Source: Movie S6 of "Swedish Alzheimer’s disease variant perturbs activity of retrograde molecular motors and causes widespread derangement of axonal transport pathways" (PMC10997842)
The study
The authors culture human neurons differentiated from H9-derived neural stem cells (about 40 days in vitro), make them express fluorescently tagged amyloid precursor protein (APP), either wild type or carrying the Swedish variant, and film APP particles in axons.

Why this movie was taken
Movies S6 and S7 go with a segmental analysis of APP transport, which measures each segment of a particle's path. By order, S6 is probably wild-type APP (probably APP-GFP) and S7 the Swedish variant; the file has no label to confirm this. Single panel: fluorescence in grey, with coloured spheres and lines that are apparently spot-tracking overlays (Imaris). The bar marked "Time" runs from blue to red and appears to colour the tracks by time. Confocal live imaging was at 2 frames per s for 30 s or 4 per s for 60 s; about 60 distinct frames suggest the former, but no clock is printed. Scale bar probably 10 µm (from the matching figure). The side of the cell body is not marked.

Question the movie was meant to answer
How do individual APP particles move along the axon over time, in terms of direction, speed, pauses and reversals?

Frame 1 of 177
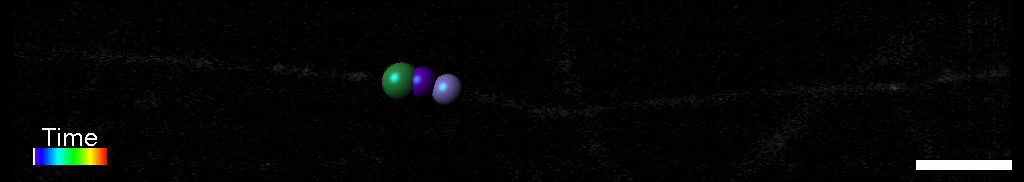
A human neuron's axon stretches across the field as a thin, faint fluorescent line, with fainter processes crossing or meeting it. Its cargo is APP, a membrane protein made in the cell body, sorted through the Golgi and loaded into small vesicles. From other work, kinesin-1 carries most APP vesicles outward at roughly one to several µm/s along axonal microtubules, whose plus ends point away from the soma. Dynein carries cargo back, including APP in endosomal and degradative compartments. Motors of both kinds can share one vesicle, so a run may be broken by pauses or reversals as motor activity, adaptors or track obstacles change. The experiment breaks each path into segments to expose these switches; this axon probably expresses wild-type APP, the reference for the Swedish variant.

Three tracked particles now sit within about 5 µm of one another along the same axon, if the bar is 10 µm. The spheres mark positions, not vesicle size, since carriers are usually near or below the resolution limit. The weak signal along the rest of the axon probably combines dispersed APP, dim carriers and background. A single frame cannot show whether these three are moving, paused or stalled together, and without the soma's position, anterograde and retrograde cannot be assigned.

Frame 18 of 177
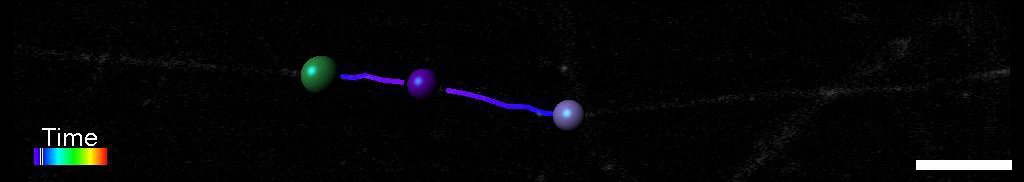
The three APP carriers behave independently: two run in opposite directions along the axon while the one between them stays parked, so they were not a cluster stalled together. The right-hand carrier covers about 12 µm toward the crossing neurite with no visible stop, while the left-hand one travels about 8 µm the other way. If this interval lasts about 3 s and the bar is 10 µm, they average roughly 4 and 3 µm/s, within the range of motor-driven transport and far too directed for diffusion. The left-hand carrier slows to about half its initial speed midway, then partly recovers, without reversing.

Axonal microtubules are known to share one polarity, so the two runs probably use opposite motors, kinesin-1 and dynein; which is which remains unknown without the soma. The parked carrier may be tethered, between engaged motors, or held by opposing ones. Transport in this stretch is not generally blocked, although neither mover had to pass the parked carrier.

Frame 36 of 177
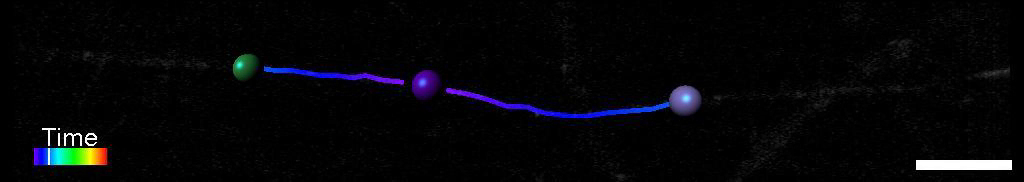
The two running APP carriers keep going in opposite directions without a visible stop or reversal, so each probably has a stably engaged motor team. The right-hand one adds about 12 µm, still near 4 µm/s if the timing and bar are right, and its unbroken run is now about 25 µm. Single kinesin-1 motors in vitro usually detach after about 1 µm, so several motors probably share the load, one holding on while another rebinds. This carrier passes the crossing neurite and follows its own axon's curve at nearly constant speed, so the crossing is no obstacle. It slows by about a quarter toward the end.

The left-hand carrier averages about 2.5 µm/s and runs past two faint untracked spots that had sat ahead of it since the start, probably parked APP vesicles. The first is still in place once it has gone by, so parked cargo does not block this track. Its speed halves beside the second spot and then recovers. A brief local hindrance there is possible, but so are fewer engaged motors or opposing pull.

The middle carrier creeps about 0.4 µm toward the right-hand one, too little to distinguish a slow pull from jiggling on a tether or tracking error.

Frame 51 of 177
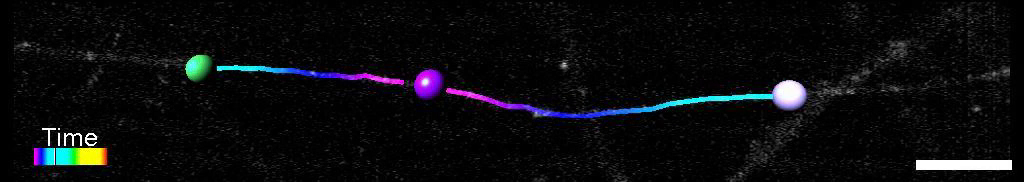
The left-hand APP carrier now makes its first near-stop, then continues in the same direction. It slows from about 2.5 to 2 µm/s, moves only about 0.2 µm in one step of roughly 0.5 s, and then covers nearly 2 µm in the next. Resuming without a reversal suggests that the same motor type regained control, perhaps after brief detachment, an obstacle or a short tug from opposing motors. The 2 µm/s average therefore mixes fast running with a pause, which segmental analysis can separate.

The right-hand carrier recovers from its earlier slowing and holds about 4 to 5 µm/s, adding nearly 11 µm to reach about 35 µm unbroken, just short of a broader crossing neurite. Its slowing was therefore not the start of a stall. The middle carrier drifts only about 0.2 µm, which still looks like tethering or balanced motors. The overlay and bar brighten along with the axons at the end, so this is not a rise in APP.

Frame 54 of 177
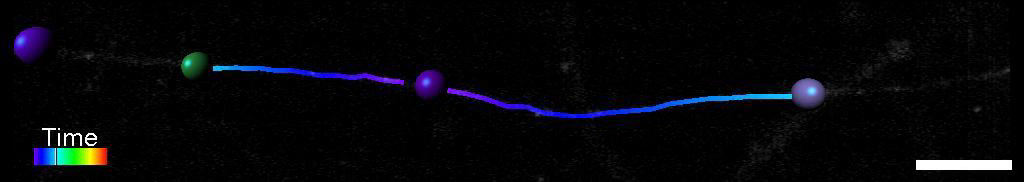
A fourth tracked APP carrier appears at the far left end of the same axon, about 17 µm beyond the left-hand carrier. It probably came in from outside the field: a faint spot had appeared at the extreme edge of the axon over the last second, where none was visible before, and has already shifted slightly inward. It is therefore probably heading toward the left-hand carrier, and the two would have to pass on the same axon.

The left-hand carrier drops back to roughly 0.4 µm in this step of about 0.5 s, so its recovery was a short burst rather than a return to steady running. Repeated slowing without reversal fits a motor team that keeps losing and regaining its grip, or intermittent opposing pull; local crowding is also possible.

The right-hand carrier advances another 2 µm, still near 4 µm/s, and starts to enter the broader crossing without slowing. The middle carrier stays parked. The brightening has already reversed, confirming it was not a change in APP.

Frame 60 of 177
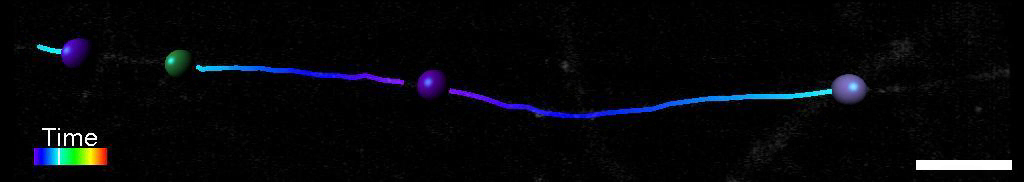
The fourth APP carrier is a genuine mover. It runs about 4.5 µm toward the left-hand carrier in roughly 1 s, which supports its having entered from outside the field. It covers about 1.3 µm in the first half and over 3 µm in the second, so it probably sped up, although a spot localised at the field edge could exaggerate the change. It shares the right-hand carrier's direction, so on uniformly oriented microtubules both probably use the same motor type.

The left-hand carrier keeps its opposite course but stays slow, at about 2 then 1.3 µm/s, closing the gap between it and the fourth to about 11 µm. Slowing before they are close argues against collision as its cause and favours weak motor engagement or a local obstacle.

The right-hand carrier runs through most of the broader crossing at about 4 µm/s, extending its run past 40 µm, so this neurite is no barrier either. The middle carrier remains parked.

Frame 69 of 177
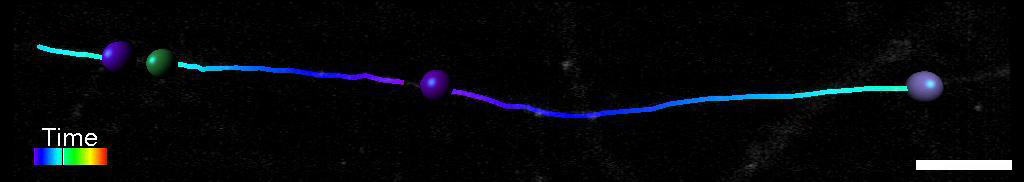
The left-hand APP carrier winds down to its second near-stop, moving about 1.2, 0.7 and then under 0.2 µm in successive half-second steps. A gradual slowdown is probably a motor team losing engagement or meeting growing opposition, rather than one abrupt detachment, but it has not reversed. The oncoming fourth carrier is still about 4 µm away, so direct contact cannot explain the stop, although both may be in a crowded or uneven stretch of track.

The fourth carrier nearly pauses first, at about 0.5 µm, then makes two steps near 2 µm, or about 4 µm/s. The near-pause falls beside a faint untracked spot that had been parked on the axon since early in the movie, probably another APP vesicle, and the fourth then runs on beyond it. Its earlier acceleration was therefore a burst within stop-and-go movement, and its motors evidently re-engaged in the same direction.

The right-hand carrier leaves the broader crossing and speeds up from about 5 to 6 µm/s, bringing its unbroken run to nearly 50 µm. Transport capacity thus remains high while one neighbour stalls. The middle carrier remains essentially parked.

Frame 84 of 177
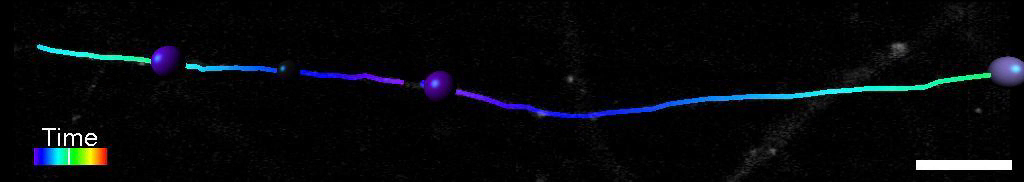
The left-hand APP carrier now seems to be pulled back: after its near-stop it drifts about 0.7 µm the other way, then its track ends. The middle carrier also shifts about 0.3 µm, so this is at best a weak reversal, perhaps opposing motors gaining a slight edge. The fourth carrier slows from about 4 to 1.5 µm/s as it closes in, halts for one step within about 1 µm of the left-hand one, then creeps up to where that one was last tracked. Crowding, a local track defect or a shared organelle could hold both. The lost track does not prove fusion. A faint untracked spot now lies about 2.5 µm beyond the meeting place, in the direction the left-hand carrier was heading, so it may have slipped past the fourth.

A fifth, nearly still carrier is detected between this site and the middle one, on track already crossed by the left-hand carrier. A faint spot sat at about this place in the opening seconds, so it is probably a vesicle parked there before the left-hand carrier ran by.

The right-hand carrier follows the axon's bend to the field edge, alternating between about 3 and 5 µm/s, with nearly 60 µm covered and no visible reversal. Its last, shorter step may be an edge effect.

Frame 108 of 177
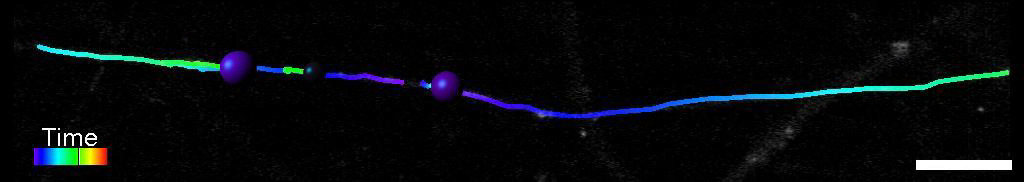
The fourth APP carrier works free of the site where it met the left-hand one, so whatever slowed it there was temporary. It advances at about 2 µm/s, slows, pauses for about 1.5 s, then restarts the same way at about 3 µm/s, if timing and scale are right. This pause lies 2 to 3 µm beyond the left-hand carrier's stall, but within about 1 µm of the place where that carrier had slowed earlier, so a hindrance on the shared track is possible.

The left-hand carrier is probably not gone. A faint untracked spot sits about 2.5 µm beyond the meeting place for roughly 2 s. A spot then appears about 2.5 µm back and begins to move in the left-hand carrier's original direction. If both are the same vesicle, it slipped past the fourth, reversed and turned again; two vesicles are also possible.

The fifth carrier mobilises in the fourth's direction, advancing about 2.5 µm in two jerks separated by a pause, probably from intermittent motor engagement. The middle carrier creeps another 0.7 µm that way; repeated drift to one side now favours a slow pull. The right-hand carrier has left the field.

An untracked spot travels about 6 µm along the thinner crossing neurite and passes the axon without turning onto it, consistent with separate tracks.

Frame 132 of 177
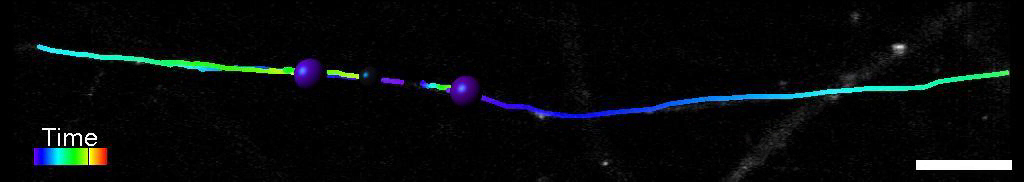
The fourth APP carrier makes the clearest back-slip of any tracked carrier so far, within a run that otherwise keeps its direction. It advances in uneven steps, slips back about 0.7 µm, recovers, then bursts forward at about 3 µm/s, if timing and scale are right. Its neighbours do not shift back, so drift is unlikely, though tracking error on a dim spot could contribute. Opposing motors probably won briefly, or the forward team lost its grip, before forward drive returned; this is the kind of switch a net speed would hide.

The faint untracked vesicle behind it, probably the lost left-hand carrier, keeps to the opposite course for about 2.5 µm and then pauses, so two-way traffic continues here although only one direction is now tracked.

The fifth carrier, nearly still when first detected, moves with the fourth for about 6 µm, near 1.5 µm/s with one near-pause, so it was a paused vesicle rather than a permanently anchored one. The middle carrier advances 2 µm at about 0.5 µm/s, then slows. This corrects the earlier picture of a parked carrier: it is mobile but slow, perhaps through weak or opposed motors. An untracked spot farther along the axon stays put, so the axon itself is not sliding along here.

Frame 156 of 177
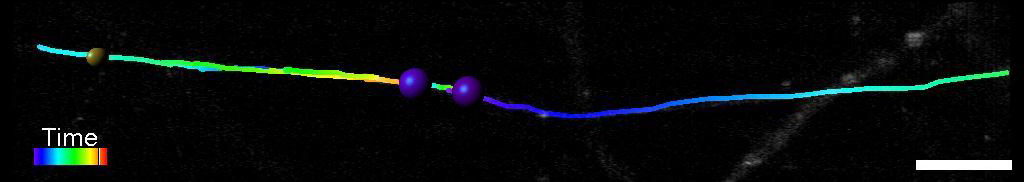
The middle APP carrier stops almost completely after its slow advance, moving about 0.2 µm and then holding still. It therefore alternates between slow movement and arrest, rather than being pulled continuously.

The fourth carrier accelerates from about 1 to over 5 µm/s toward the fifth, if timing and scale are right. Once within about 2 µm it jerks back and forth, with two back-slips of 0.6 to 0.7 µm. Opposing motors may have won briefly, or the tracked spots were assigned differently while close together. The fifth creeps forward unevenly, steps ahead about 1.3 µm, and its marker vanishes. Half a second later the fourth's track leaps about 4 µm to roughly 1 µm beyond the fifth's last position, where the fifth would be at its own pace. An identity swap is likelier than a genuine burst, so the carrier that goes on is probably the fifth, and the leap should not count as speed or as evidence of fusion.

The faint untracked vesicle, probably the lost left-hand carrier, restarts in its original direction and seems to run about 10 µm. Another faint one comes the other way and they cross, so their identities are uncertain. A sixth carrier is detected near that crossing and stays still; a faint spot was parked there early on, so it probably did not arrive now. In the broader crossing neurite, an untracked spot long parked shifts about 2 µm, apparently restarting.

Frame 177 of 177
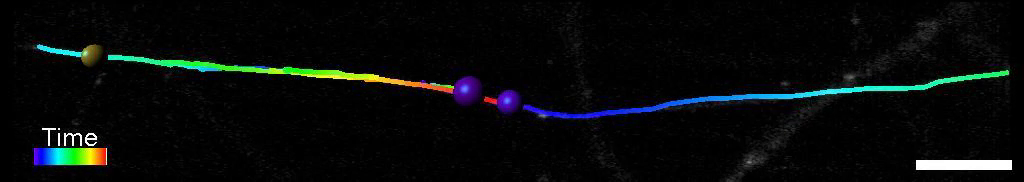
A moving APP carrier runs past the stationary middle one without stopping, a closer test than the faint parked spots passed earlier. The mover, probably the fifth carrier after its likely identity swap with the fourth, starts near 1.3 µm/s, holds about 3 to 3.5 µm/s as the two overlap, and leaves unevenly at about 2.5 and then 4 µm/s, if timing and scale are right. The middle carrier stays put throughout, so a parked vesicle does not necessarily block traffic. The mover may use another microtubule or have enough motors to step around it. Its detected spot is smaller on leaving than on arriving, so an exchange of identities during the overlap cannot be excluded, but the steady approach and exit favour simple passing. The overall speeding up probably reflects stronger motor engagement or less opposition, with no sign of a reversal.

The sixth carrier remains essentially parked while the mover covers about 10 µm, and a faint untracked vesicle behind it advances a further 4 µm or so in the mover's direction before fading from view. Active and arrested carriers thus coexist on this axon. This is why segments describe the transport better than one net speed, although without the soma's position the directions remain unassigned.

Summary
APP made in the neuron's cell body is carried along axonal microtubules in small vesicles. In other work, kinesin-1 moves most of them outward and dynein moves cargo back; APP-EGFP ran at about 1 to 9 µm/s outward and 1 to 5 µm/s back in rat neurons (PMC3889811). Assuming 30 s of imaging and a 10 µm bar, three carriers start within about 5 µm of one another and then separate. One runs nearly 60 µm at about 4 µm/s, without visible stop or reversal, and leaves by about 14 s. A second goes the opposite way for about 25 µm, passing faint parked spots and slowing repeatedly; it nearly stops at about 7.5 and 9 s and again near 11.5 s, drifts slightly back, and its track is lost by 14 s. A faint untracked vesicle later continues on its course and is probably the same one. The third creeps and pauses, covering only 4 to 5 µm. A fourth enters at about 9 s, moves in bursts, slips back briefly near 20 s, and probably swaps identity with a fifth near 26 s. Finally, one mover passes the stationary third carrier by 30 s. Speed and pausing therefore differ between individual vesicles, probably through motor engagement and local track conditions.

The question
This movie answers the question partly. Individual APP carriers move in both directions, at about 0.5 to 6 µm/s. Sustained runs (frames 1 to 84), near-stops with resumption in the same direction (51 and 108), slow creep with arrest (108 to 156) and brief back-slips (84, 132 and 156) are all visible. Tracked carriers make no long reversal, and back-slips of about 0.7 µm may include tracking error; a faint untracked spot may reverse for about 2.5 µm (84 to 108). The tracks miss several faint vesicles, so they understate two-way traffic and parked cargo. Anterograde and retrograde cannot be assigned without the soma, and absolute speeds depend on inferred timing and scale. Identity swaps make some late segments unreliable. One axon, probably wild type, cannot show a Swedish-variant effect.

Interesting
First, movers pass parked carriers without stopping: the opposite-going carrier passes faint spots early (18 to 36), and a late mover passes the third carrier (156 to 177). They may use a neighbouring microtubule or sidestep; passing is likely, but an identity exchange is possible. Two-colour or photoconverted APP vesicles would tell, and super-resolution tubulin imaging could show separate tracks.

Second, two carriers going opposite ways slow within about 1 µm of the same place (51 to 54 and 84 to 108), and both halt where they meet (69 to 84). A microtubule end, where other axonal vesicles are known to pause (PMC7873188), a stationary organelle or contact between the vesicles could cause this. Confidence is low, with only two carriers. Longer movies with EB3, tubulin and organelle markers would show whether pauses recur there.

Third, one carrier runs smoothly past two crossing neurites while others on the same axon advance in jerks (36 to 156). They may be different compartments or carry different motor teams. The difference is clear, but its cause is a guess. Co-imaging Rab and lysosome markers, with acute kinesin-1 or dynein inhibition and a marked soma, would test it.

